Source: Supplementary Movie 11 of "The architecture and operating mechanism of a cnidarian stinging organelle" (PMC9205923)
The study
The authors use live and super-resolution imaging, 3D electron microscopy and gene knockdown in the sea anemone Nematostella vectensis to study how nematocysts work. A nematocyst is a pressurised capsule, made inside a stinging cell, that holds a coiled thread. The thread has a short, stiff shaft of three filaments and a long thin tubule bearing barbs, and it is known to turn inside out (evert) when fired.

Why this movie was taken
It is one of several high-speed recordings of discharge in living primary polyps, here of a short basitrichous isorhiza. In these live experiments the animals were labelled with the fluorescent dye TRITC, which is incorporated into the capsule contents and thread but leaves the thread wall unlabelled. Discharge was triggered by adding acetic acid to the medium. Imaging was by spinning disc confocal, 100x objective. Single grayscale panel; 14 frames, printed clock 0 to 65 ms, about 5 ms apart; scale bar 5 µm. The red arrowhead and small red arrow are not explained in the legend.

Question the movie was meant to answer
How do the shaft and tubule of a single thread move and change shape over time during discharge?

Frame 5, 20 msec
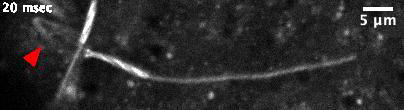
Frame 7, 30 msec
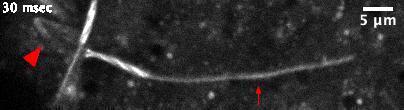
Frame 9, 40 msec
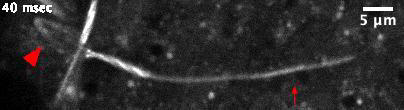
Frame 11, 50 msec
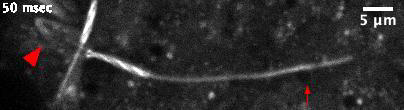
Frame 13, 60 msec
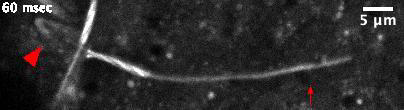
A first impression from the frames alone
Labelled material keeps moving forward inside a tubule that has stopped everting. Seen: the tip stops at about 35 µm beyond the shaft by 15-20 ms. From 25 ms a brighter stretch of tubule, marked by the authors' arrow, travels roughly 11-12 µm toward the tip while the outline adds no length. Established: in a taut, inside-out thread, sliding of the inner tubule should advance the tip by about half the sliding distance. Inference: supply of uneverted tubule and turning at the tip have become uncoupled, so the inner tubule is probably pushed from behind and buckles or folds. This is hard to explain if tip eversion alone pulls the inner tubule forward. A slug of capsule contents is the main alternative.

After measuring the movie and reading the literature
Inner sting thread advances after tip stops
After the tip of one firing sea-anemone sting thread stops, a bright stretch inside it keeps moving toward the tip for about 20-25 thousandths of a second; the authors' movie caption already reports this as the inner, not yet everted tube sliding forward.

A nematocyst thread lengthens by turning inside out at its tip, so the part not yet everted must run forward inside the part that has. This movie catches one thread whose tip stops while something inside continues.

What cannot be settled comes first: with one dye and one plane, nothing here tests whether the moving label is tubule or fluid, or what drives it.

The observation holds, in one thread of one. The tip reaches 35.3 µm beyond the shaft at 15 ms and never advances again, ending at 34.2 µm. From 25 ms a brighter zone appears about 15 µm beyond the shaft. Its centroid moves 9-10 µm by 50 ms, its leading edge nearly 12 µm, at about 0.45 µm/ms, then stands still. Each step has gain in front and loss behind; 0 of 5,000 shuffles of frame order gave such a trend. Drift, bleaching, saturation and arrow overlay do not explain it, though another thread at the cell edge also varies somewhat.

The likeliest explanation is sliding and gathering of uneverted tubule, which fixed threads show as a dye-bright inner core. The front is not 12 µm of sliding: the added signal equals at least 3.7 µm of tubule, about 7 µm if half the starting signal was inner tubule. Even the smaller figure should have advanced the tip by nearly 2 µm under taut eversion, so uncoupling is a fair inference. Pushing and buckling are not shown: signal falls 11% behind the front, as relaxation would also give, and the width does not change. A matrix slug remains possible.

Across stalled threads the count is 2 of 3. In Movie 7 a bright zone emerges 25-30 ms after arrest and shifts forward in the last frames (z about 7); equally bright tubule in that movie stays at 2.6 or less, but brighter capsules and the shaft vary as much or more, and the movie ends there. Movie 10 shows no such zone.

The main claim is the authors' own. The Movie 11 caption says 'arrested tubule eversion and the forward movement of the uneverted tubule inside the everted fraction', and the Discussion, citing this movie, speaks of forces that push the tubule forward until it reaches an obstacle. No figure viewed (Figs 2-4, Supplementary Fig 5) plots it, and the Supplementary Information text is silent. What remains is modest: the measurement, the gain-and-loss pattern and a probable second case. Longer raw recordings of stalled threads with separate wall and contents labels would decide between tubule and fluid.

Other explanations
1) Slug of labelled capsule matrix in the lumen, about 15-20%, not excluded: TRITC labels contents, and the Discussion proposes flow of matrix into the lumen. Against: no slug seen leaving the shaft or crossing the first 15 µm (it could pass between frames); signal falls behind the front. 2) Relaxation or untwisting of the inner tubule with slack gathering distally: a sub-case of the best explanation, about equal to pushing. For: proximal loss, the paper's untwisting idea. Against: possible net gain. 3) Free tail of the tubule leaving the capsule and gathering, about 10%. For: trailing step in brightness. Against: proximal signal falls only 11%; no tail seen crossing the shaft. In Supplementary Fig 5a the lagging end is still in the capsule early in Phase III, which does not decide the later state. 4) Focus or tilt change, about 5%. For: tip fades slightly, edge-thread lines vary by up to 95 units. Against: fixed outline, unchanged width, one-way gain and loss. 5) Hidden tip growth out of plane, about 5-10%: single plane; the tip stays visible at a constant place. 6) Compression, arrow overlay or display artefact, under 2%: background from the arrow-free side.

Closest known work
Nearest: PMC9205923 (opened): same movie, same event, same identity given for the moving material. Left as new: the measurement, the gain-and-loss pattern, and a probable, incomplete second case in Movie 7. PMC7526891 (opened, passages): microsporidian polar tube; nuclei move inside the fired tube at about 270 µm/s and pause; contents move within a fired tube, but cargo rather than uneverted wall. PMC7805729 (opened, passages): everting robots; tail slides inside and everts at the tip, tail and tip move at different speeds, slack can build up in the tail; engineering analogue. PMC3944512 (opened, passages): Nematostella capsules for drug release; no inner tubule motion in passages seen. PMC4321713, PMC8523708, PMC10931468: search results only, not opened.

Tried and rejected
Drift, bleaching, saturation, duplicate frames and arrow overlay as causes. Width fit for folding: negative. Shuffled frame order as null. First mass-balance script failed, rerun in a check. Misplaced Movie 7 control lines of a check (one gave a false z of 8.7) replaced in a check. Movie 10 profile for a travelling gain: negative. Movie 6 frame-difference scan: no usable single thread. Literature searches found no separate report of inner-tubule motion after arrest.

